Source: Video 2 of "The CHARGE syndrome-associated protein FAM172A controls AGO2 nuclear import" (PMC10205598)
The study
The authors ask how AGO2, a small RNA-binding protein without its own nuclear localization signal (NLS), moves between cytoplasm and nucleus, and whether its binding partner FAM172A, which has a bipartite NLS, plays a part. They use mouse cells, including the neuroblast line Neuro2a (N2a).

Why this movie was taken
Living N2a cells were co-transfected with AGO2 carrying the N-terminal half of Venus and FAM172A carrying the C-terminal half. Green is the reconstituted Venus signal (BiFC), which appears where the two proteins come together. Here FAM172A has point mutations in basic residues of both halves of its NLS. Cells were treated with leptomycin B (LMB, 2 ng/ml), which blocks CRM1-dependent nuclear export. Single-panel confocal view; no nuclear stain, clock or scale bar is visible in the two frames seen. Text: imaged every 20 min for 5 h after LMB addition. The first and last frames look quite different; whether the field is the same throughout is unsure.

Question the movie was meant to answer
Where in the cell is the BiFC signal, and does its distribution change over time under LMB when the FAM172A NLS is mutated?

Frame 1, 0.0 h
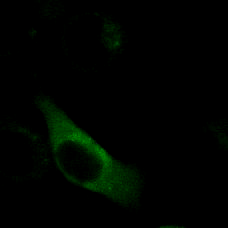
In these neuroblasts, AGO2 and FAM172A bearing a disabled NLS are meeting in the cytoplasm. Each carries half of Venus, so the signal reports pairs that have come together and says nothing of unpaired protein. The most strongly expressing cell has signal throughout its body and into its tapering end, strongest beside a dark oval that is almost certainly the nucleus, though no DNA stain confirms it. Its neighbours are much dimmer, probably because they took up or expressed less of the two plasmids, and at least two also seem to surround a dark interior.

Normally, importins recognise basic NLS clusters and carry cargo through nuclear pores, while CRM1 carries proteins with export signals back out. The joined pair, roughly 170 kDa by my estimate, should be too large to diffuse in readily. A cytoplasmic steady state could therefore mean poor import, or import balanced by fast export. Leptomycin B separates these: with CRM1 blocked, complexes that enter and depend on it to leave should accumulate inside, whereas complexes that cannot enter should stay out. BiFC is also generally close to irreversible, so the pairs should remain traceable. At the start of the recording, the nucleus is nearly empty of signal, which is only the baseline and does not yet show that import has failed.

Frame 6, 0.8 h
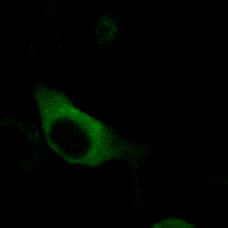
The paired AGO2 and NLS-mutant FAM172A remain in the cytoplasm through the first 50 minutes, with the nucleus of the brightest cell still dark and sharply outlined, at well under a tenth of the cytoplasm's brightness. Leptomycin B traps CRM1 cargo only as fast as that cargo enters, so this is still too early to separate poor import from slow entry. In the paper's companion movie of intact-NLS pairs under the drug, the followed cell's nucleus is also still darker than its cytoplasm at this stage. The dark nucleus here is thus expected under either reading, although very fast entry balanced by CRM1-driven export is harder to fit.

The same cell is meanwhile remodelling. Its broad end withdraws by 0.5 h, leaving a thin strand with a small terminal swelling, and a dim extension then spreads from that side by 0.8 h. Actomyosin contraction and loss of adhesion followed by renewed actin-driven protrusion probably explain this, since neuroblasts are motile; nothing ties it to the drug. The complexes follow the cytoplasm into its new shape, yet stay out of the nucleus.

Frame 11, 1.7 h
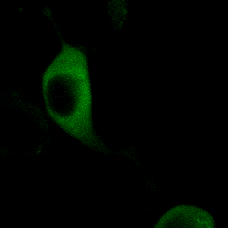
The AGO2 and NLS-mutant FAM172A pairs still fail to build up in the nucleus at 1.7 h, although leptomycin B has had another 50 minutes to trap any that enter. This fits poor import but does not yet rule out slow entry: in the paper's intact-NLS movie, the nucleus is still at only about a third of the cytoplasm's brightness at this stage. The nucleus here blurs along one flank, probably because its curved envelope crosses the optical section obliquely; its centre stays dark. In the second bright cell, a dimmer interior surrounded by signal suggests the same exclusion.

The main cell becomes bipolar and advances past its neighbours, carrying its nucleus along, although much of its apparent shift is shared by the neighbours and so is probably field drift. The rear extension fills with cytoplasm by 1.0 h, then swings round and narrows to a tail by 1.7 h, while the opposite end advances and bears a thin process. Actin-driven protrusion in front and actomyosin contraction behind probably drive this, perhaps squeezing the nucleus, whose section is about a fifth smaller. Even this reshaping leaves the nuclear barrier apparently intact.

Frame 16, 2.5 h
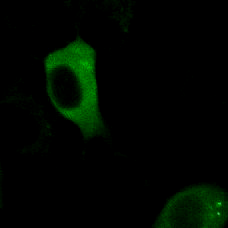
The AGO2 and NLS-mutant FAM172A pairs are still shut out of the main cell's nucleus 2.5 h into the recording, and the absence now carries weight. Its nucleus holds only about 5% of the adjacent cytoplasm's brightness, whereas in the paper's intact-NLS movie the followed nucleus has reached about 80% at this stage. Poor import is therefore the best reading. The nuclear flank that was blurred at 1.7 h is sharp again, which supports an obliquely cut envelope rather than entering complexes. The second bright cell's interior is a little under half as bright as its cytoplasm; out-of-focus cytoplasm or a small nuclear pool could explain that.

In that second cell, compact puncta are faint in the cytoplasm at 2.0 h, stand out by 2.2 h and persist. AGO2 is known to concentrate in P-bodies, so these may be such RNA granules, but aggregates, lysosomes or structures moving into focus are equally possible without a marker.

The main cell pulls in its tail by 2.0 h as its nucleus tilts; the tail re-extends thinly by 2.2 h and broadens by 2.5 h while the nucleus swings back upright and becomes slightly slimmer. Shifting cytoskeletal tension probably turns the nucleus, more than it reshapes it, without visible leakage.

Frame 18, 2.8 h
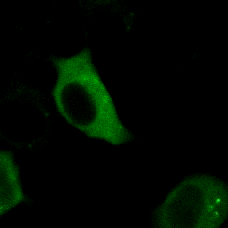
The AGO2 and NLS-mutant FAM172A pairs remain cytoplasmic at 2.8 h, and the pattern now appears in more than one cell. The main cell's nucleus stays at well under a tenth of the cytoplasm's brightness. In the second bright cell, the dim interior now has a clearer outline and has not brightened relative to its cytoplasm since 2.2 h, which argues against progressive nuclear entry; it cannot tell out-of-focus cytoplasm from a small, steady nuclear pool. A third expressing cell, barely at the edge of view at 2.5 h, has moved in; its interior also looks dimmer than its rim, but too little of it is visible to be sure this is the nucleus.

The main cell shifts toward its former tail, which becomes a blunt, broad end, while the opposite end draws in between two pointed corners. Those corners are probably remaining adhesions, with contraction pulling the membrane inward between them. The nucleus travels along and tilts with the cell, and the neighbours do not move that way, so this is the cell's own movement.

The second cell's puncta persist, so a passing focus change explains them less well; their identity remains open.

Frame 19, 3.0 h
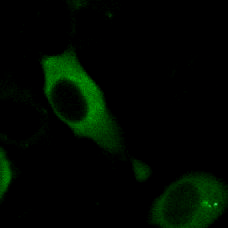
The main cell is probably extending its former tail again, and the AGO2 and NLS-mutant FAM172A pairs move into it while still staying out of the nucleus. The blunt end of 2.8 h has become a longer, dimmer taper, probably because the cytoplasm there is thinner or slopes out of the optical section. Beyond it lies a teardrop of signal pointing back at the cell, most likely a terminal swelling on a neck too thin or out of focus to see, like the one at 0.5 h. A shed fragment or another cell's process remains possible.

The second cell's dim interior is now a distinct oval bordered by cytoplasm, strengthening the case for nuclear enrichment being avoided there despite the haze. Its puncta lie closer to one another, at about the same distance from that oval, so they have rearranged by a small amount. Local diffusion, short microtubule-driven steps or a slight focus change could each do this, and would suit granules or lysosomes alike. The third cell has lost its pointed corner and largely left view, adding nothing about its nucleus.

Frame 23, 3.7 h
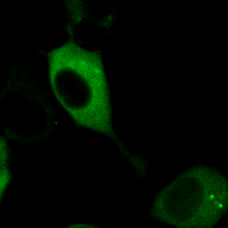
The main cell keeps its AGO2 and NLS-mutant FAM172A pairs out of the nucleus at 3.7 h, at about 5% of the adjacent cytoplasm's brightness, while its body shortens and its processes grow clearer at both poles. More than three hours without build-up makes even slow entry followed by CRM1-dependent export less likely, though no cargo in this field confirms that export is blocked.

The cell's tail becomes a thin strand joined to a dim swelling, which supports the earlier reading of the detached teardrop as a terminal swelling. The swelling was not visible at 3.3 h, so it either left the optical section or withdrew and re-extended. The opposite pole bears a thin process that is clear by 3.3 h and reaches a dim patch, and the body closes up on that patch by 3.7 h. The patch borders a round, dark centre much like the nucleus of the dim neighbour on that side, so contact with that neighbour is more likely than a growth cone, though the two could overlap. Contraction between adhesions probably draws the body and nucleus toward that pole.

The second cell's nucleus stays dim without brightening, and its puncta persist on the same side with little net movement, so directed transport is not established. The main cell also develops faint perinuclear patches, perhaps early granules or local crowding.

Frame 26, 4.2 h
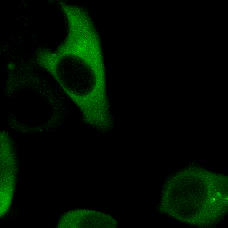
The AGO2 and NLS-mutant FAM172A pairs are still kept out of the main cell's nucleus at 4.2 h, even as the cell redistributes its cytoplasm toward one pole. The tail is only a faint trace by 4.0 h and a blunt end by 4.2 h. The opposite pole, which thickens by 4.0 h, becomes a long, broad arm filled with complexes, and a side corner swells into a short lobe. Protrusion there and contraction at the former tail probably drive this. The nucleus moves the same way by about a third of its length; the neighbours move less in that direction, so field drift explains only part of it.

The dim patch beyond that pole encloses a dark centre at 4.0 h, like a dim cell around its nucleus, and then gives way to the arm. It is probably the weakly expressing neighbour on that side, which the arm then pushes past or overlies, though a thin leading process later filled by cytoplasm remains possible.

Another expressing cell, now further into view, has a dimmer interior, probably its nucleus. The second cell's puncta persist but rearrange, while the main cell's perinuclear patches do not sharpen into granules, favouring local crowding.

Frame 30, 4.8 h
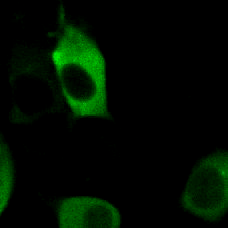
The AGO2 and NLS-mutant FAM172A pairs end this interval still cytoplasmic, after nearly five hours without nuclear build-up. The main cell's contraction makes this clearer: its long arm fades and shortens by 4.5 h, leaving a thin process by 4.8 h, while the side lobe shrinks to a compact, bright corner. Its cytoplasm brightens as the body shortens, probably because the cell thickens and packs more complexes into the section; its total signal also rises, so more Venus may be forming. Its nucleus is slightly hazier than before 4 h but still under a tenth as bright as the cytoplasm, which out-of-focus light from a thicker cell could explain. The former tail becomes a concave edge between two corners, again suggesting contraction between adhesions.

The cell entering from below now shows a dim oval bordered by cytoplasm, supporting cytoplasmic enrichment there. The second cell rounds up and shifts partly out of view, probably carrying its brightest cluster of puncta beyond the edge and leaving a fainter spot.

Poor import best explains all this, consistent with FAM172A's NLS being needed. In the paper's intact-NLS movie under the same drug, by contrast, the nucleus comes to match or exceed the cytoplasm. Unpaired AGO2 is invisible here, and no export control is shown in this field.

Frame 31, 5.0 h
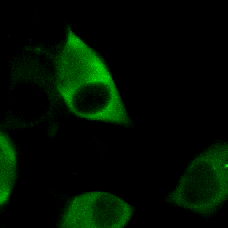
The AGO2 and NLS-mutant FAM172A pairs remain cytoplasmic at 5.0 h, even as the main cell shifts its nucleus toward its former tail and turns it by roughly 70 degrees. The neighbours do not move that way, so field drift cannot explain it. The cell tapers to two opposite points: the bright side corner and one lower corner are gone, while the concave edge now bulges around the nucleus. Release of those adhesions, with tension shifting to the remaining tips, could turn the nucleus, which stays sharply bounded and only about an eighth as bright as the adjacent cytoplasm. That faint haze is above the level of the first hours; it may be out-of-focus light from brighter cytoplasm, and at most a trace of entry. A paler zone also opens in the cytoplasm beside the nucleus's former position, perhaps where the cell is thinner or organelles exclude the complexes.

The cell from below shows more of its dim oval, and the second cell, extending a new pointed corner, keeps its interior dim too. The second cell's earlier spot is fainter and a brighter one appears at the edge of view, so the earlier loss was probably movement out of view rather than dispersal.

Across five hours, poor import remains the best explanation, though slow entry with CRM1-independent exit is not excluded.

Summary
AGO2 and FAM172A each carry half of Venus, so the signal marks only pairs that have come together. Import of such a large pair would normally need an NLS and importins. CRM1 exports suitable cargo, and leptomycin B should trap that cargo inside the nucleus.

At 0.0 h, the NLS-mutant pairs fill the main neuroblast's cytoplasm and leave a dark oval, almost certainly its nucleus. That oval stays at roughly 5-8% of the adjacent cytoplasm's brightness through 4.2 h, and at about a tenth by 5.0 h, while the cell keeps remodelling. The cell becomes bipolar by 1.7 h and extends a tail with a probable terminal swelling at 3.0 h. It then sends a broad arm from the opposite pole at 4.2 h and retracts it by 4.8 h. By 5.0 h the nucleus has shifted and turned. Actin protrusion and actomyosin contraction probably drive these changes.

The complexes follow the cytoplasm without visible leakage into the nucleus. Two other expressing cells have ovals a little under half as bright as their cytoplasm, and in the one followed from 2.8 to 5.0 h this ratio stays flat. The main cell's total signal roughly doubles between 0.8 and 5.0 h, so continued Venus formation is likely, with thickening adding to local brightness.

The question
The BiFC signal is cytoplasmic, and it does not visibly redistribute into the nucleus during five hours in leptomycin B. The main cell shows this clearly at 0.0, 1.7, 3.0, 4.2 and 5.0 h. The second cell (2.8 to 5.0 h) and the cell entering from below (5.0 h) support cytoplasmic enrichment, though their nuclear haze prevents a claim of complete exclusion.

The paper's companion movie with intact FAM172A gives the contrast: under leptomycin B, its followed nucleus brightens from about a third of the cytoplasm near 1.7 h to about 80% by 2.5 h and parity or above by the end. Early darkness alone was therefore uninformative, and the divergence becomes telling from about 2.5 h. Poor import caused by the mutated NLS is the best explanation. The comparison rests on single followed cells; this field has no export-block control or nuclear stain, unpaired AGO2 is invisible, and slow entry with CRM1-independent exit is not excluded.

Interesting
1. The brightest cell has the darkest nucleus, while two dimmer cells have hazy ones (2.8 to 5.0 h). This could reflect nuclear thickness and out-of-focus cytoplasm, or a small nuclear pool that differs between cells, perhaps from entry when the envelope breaks down at mitosis. The steady haze argues against ongoing accumulation, but its cause is uncertain. Z-stacks with DNA and lamin markers, following cells from division, would test this.

2. The second cell forms bright, lasting puncta, faint at 2.0 h and clear from 2.2 h, that rearrange beside its nucleus. They could be P-bodies, lysosomes or BiFC aggregates. I am confident they exist, but not what they are. DCP1A, G3BP1 and LAMP1 markers, with a split-Venus-only control, would help.

3. The main cell's nucleus shifts and turns by roughly 70 degrees between 4.8 and 5.0 h, as the cell loses corners. Released adhesions could rebalance cytoskeletal pull on it. The movement is clear but the mechanism is a guess. Imaging actin, microtubules and adhesions, with and without blebbistatin or LINC disruption, and with an LMB-free control, could test it.

